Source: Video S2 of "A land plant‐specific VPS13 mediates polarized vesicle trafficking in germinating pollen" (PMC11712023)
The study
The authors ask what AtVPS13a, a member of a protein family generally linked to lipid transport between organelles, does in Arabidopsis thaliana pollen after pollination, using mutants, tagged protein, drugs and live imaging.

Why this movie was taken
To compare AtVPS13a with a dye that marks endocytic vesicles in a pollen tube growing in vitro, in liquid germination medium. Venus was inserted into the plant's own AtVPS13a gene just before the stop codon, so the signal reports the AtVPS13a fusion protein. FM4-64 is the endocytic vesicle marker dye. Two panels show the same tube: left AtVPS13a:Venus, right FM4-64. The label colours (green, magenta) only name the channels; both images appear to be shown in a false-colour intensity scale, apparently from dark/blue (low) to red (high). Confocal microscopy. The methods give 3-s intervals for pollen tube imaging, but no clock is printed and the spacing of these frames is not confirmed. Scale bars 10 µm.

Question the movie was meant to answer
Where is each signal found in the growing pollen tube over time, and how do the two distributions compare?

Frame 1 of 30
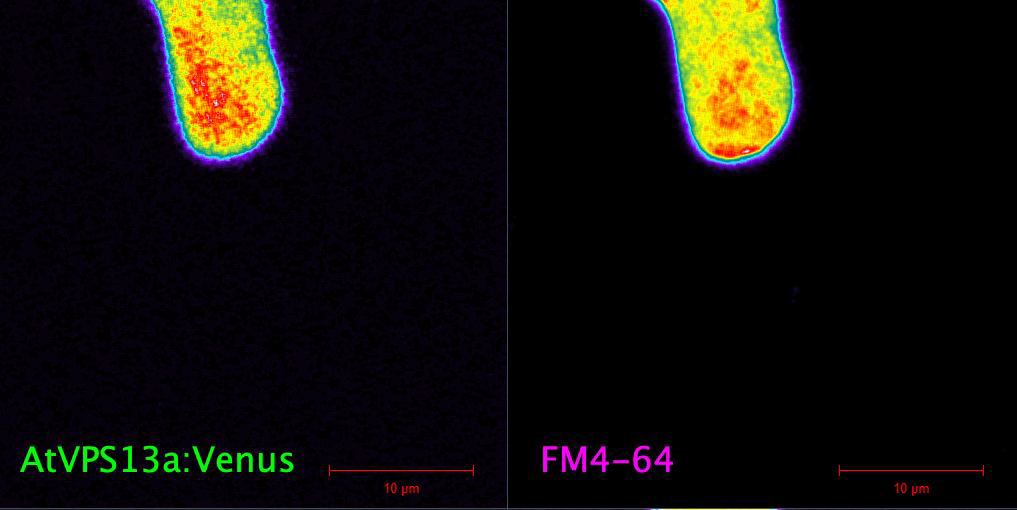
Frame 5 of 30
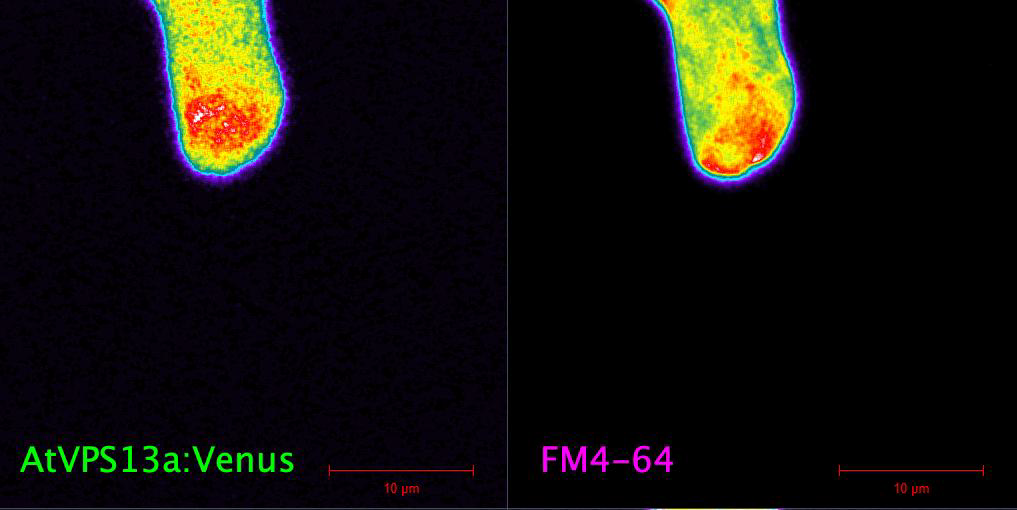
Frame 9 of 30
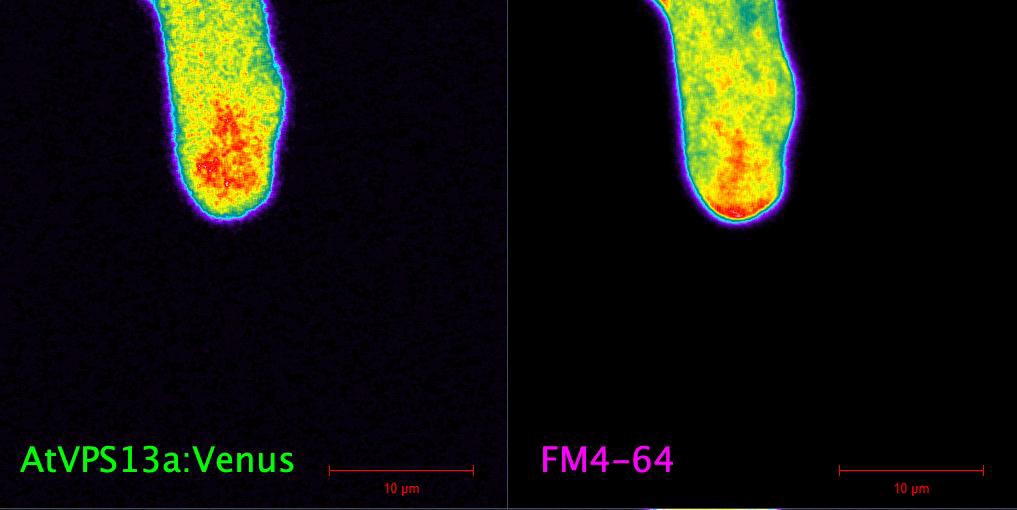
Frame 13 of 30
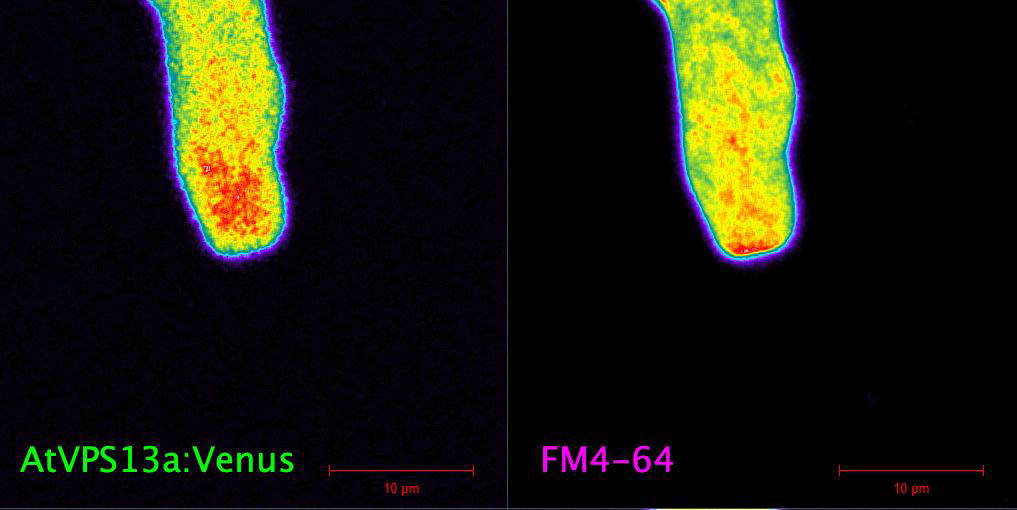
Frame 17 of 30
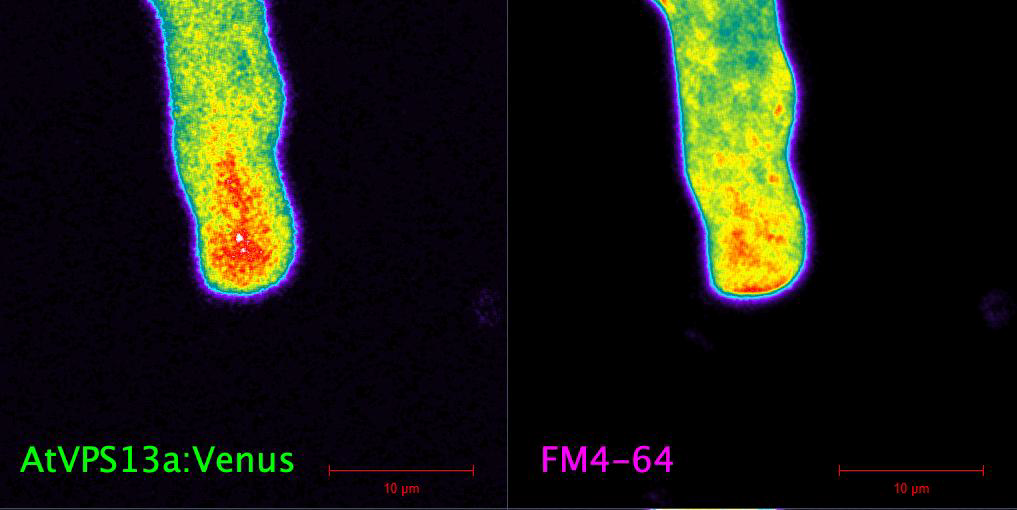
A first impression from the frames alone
Vesicle build-up and a dented wall come before a growth spurt. In frames 3-5 the dye cap splits into two patches flanking the pole. The larger patch reaches the brightest level of the display beside a shallow inward notch (frame 5), while the tip advances slowly (about 0.3 µm per frame). In frames 6-7 the notch smooths, the patches merge at the pole and advance more than doubles (about 0.7-0.8 µm per frame through frame 9). An indentation at the site richest in labelled membrane is the opposite of what steady secretion would produce. Inference: vesicles may dock but not fuse on a locally stiff wall, or membrane may be retrieved there, and later release may feed the spurt. Pulsed growth is known in other pollen tubes, but a dent at the vesicle maximum is not explained by the background.

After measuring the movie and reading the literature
Membrane dye shifts sideways before pollen tube speeds up
In one pollen tube, a membrane dye gathered on one shoulder of the slow-growing tip a few frames before that side expanded and the tube sped up; this happened before one spurt only, and the dent reported there is a marginal feature seen mainly in a single frame.

What could not be tested comes first: there is one tube, one plane, no wall or secretion marker, no confirmed clock, and no other movie with FM4-64 (0 of 4 opened). Cause and mechanism are therefore untested.

A pollen tube grows by adding membrane and wall at its tip, often in pulses. The first reader saw dye-labelled membrane gather on one shoulder beside a dent, just before a growth spurt, and suggested vesicles waiting to fuse.

The spurt is real. Advance rises from 0.13-0.37 µm per frame to about 0.8, equally in both channels, while the shank stays still. The dye shift is also real, though dated differently: it starts at frame 2, peaks at frame 4, shows two patches in frames 4-6 and returns to the pole at frame 7. During frames 2-5 dye does not match where the outline advances (correlation -0.39 to 0.07); at frame 7 it does (0.90), but the match later fails again (0.21 at 14, -0.21 at 18). The dye-rich shoulder advances slowly first (0.24 µm after frame 4), then quickly (0.61-0.74 after frames 6-9).

The dent is the weak part. It measures 0.09-0.12 µm in the dye channel, mainly in frame 5. It stands out at one contour level, barely at the outer one, and not in Venus. Synthetic dents place the true amplitude near 0.2 µm, where Venus could miss it. It lies between the patches, not on the brightest dye. No wall is stained, so "dented wall" is unobserved.

The simplest account is a slow phase followed by expansion on a different side, leaving the bulge and neck. In 2 of 2 lateral shifts the same side advanced afterwards, but only 1 of 2 preceded a spurt, only 1 had a dent, and their lags differ; cross-correlation shows no fixed lag. Tilting through the plane is not excluded. Docking without fusion is not supported: FM4-64 marks plasma membrane, endocytic and recycling vesicles together, and polar dye stays high during fast growth.

The paper uses this movie only to say that the two tip patterns differ, and shows pulsed growth in Venus kymographs. The literature already holds the components: FM4-64 that oscillates with growth and re-orients with polarity, slowdown and asymmetric deposition before turning, secretion anticipating growth and flank secretion. My searches returned no report of such a dent, but two key originals could not be read. This is a new instance, in one tube, of a known behaviour. Timed z-stacks with a wall stain would settle the dent.

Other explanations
Rivals concern partly different features, so the percentages do not add to 100.

1. Dent is an edge-detection effect of uneven dye under blur: it lies between two bright patches, is strong only in FM and in one frame at fixed levels, and shrinks at the outer contour (z 2.2). Against: it survives local normalisation (0.124 µm) and is visible by eye in frames 5-6. About 40% as main cause of the dent; compatible with the best explanation.

2. Dome tilting or rolling through the section: could give shoulder brightness, a notch and apparent acceleration. For: single plane; the tip later blurs with a halo (frames 24-30). Against: the edge is sharp in frames 1-12, both channels agree in speed, and the new outline persists as a bulge and neck. Both channels share the plane, so their agreement does not exclude it. The z-stack test cannot be run. About 15-20%.

3. Docked-but-unfused vesicles on a stiff wall, released later (first reader): no fusion or wall marker; FM4-64 cannot separate membrane, docked and recycling vesicles; the dye maximum is not on the dent; polar dye stays high during fast growth to about frame 15 instead of being spent. About 7%.

4. Local membrane retrieval, or membrane pushed in by fresh wall deposit: would match a dye-rich slow flank and wall thickening during halted growth, but there is no wall channel. About 10%.

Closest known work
Nearest opened: PMC7573165, a review stating that FM4-64-stained apical endocytosis oscillates with growth rate and re-orients with polarity change (its Fig. 2B, derived from Zonia and Munnik 2008, Onelli and Moscatelli 2013; text cites Wang 2013). Same: dye, oscillation, re-orientation. Left as new: only the dent and the frame-by-frame order in this one tube, neither established.

PMC5698331 (opened): Arabidopsis tubes guided by LURE; active ROP1 shift and propidium-iodide wall asymmetry precede turning, and slowdown is frequent right before turning. Same sequence; differs: external cue, other markers.

PMC5371762 (opened): lily; secretion anticipates growth by about 100 degrees, citing McKenna 2009; wall thickens during inhibited growth. Differs: wall dye, KCN.

PMC6092427 (opened): lily; secretion and apical wall accumulation precede the elongation maximum.

PMC4844360 (opened): FM4-64 FRAP points to fast secretion at apical flanks, slower at the centre.

PMC5293803 (opened): cites Parton 2001 on FM4-64 apical accumulation. PMC5853864 (opened): oscillation analysis in Arabidopsis.

Not read: Parton et al. 2001 J Cell Sci, whose title says apical vesicle accumulation and growth rate are related (reference seen); McKenna 2009, PMC2782290, not in the open collection.

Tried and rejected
Dent measured at fixed contour levels and local half-maximum, in both channels, and calibrated with synthetic dents: a marginal FM feature, 1 event. Stage drift rejected (stationary shank). Repeated frames rejected (no zero frame differences). Dye decline (tube mean 0.589 to 0.538 by frame 20) is too slow to explain the shoulder change. Frames after 24 were excluded from dent ranking because the tip blurs and contours become ragged (hull deficits to 0.3 µm or more there). A fixed left-right dye-to-growth lag was sought and not established. Germination movies could not test it.

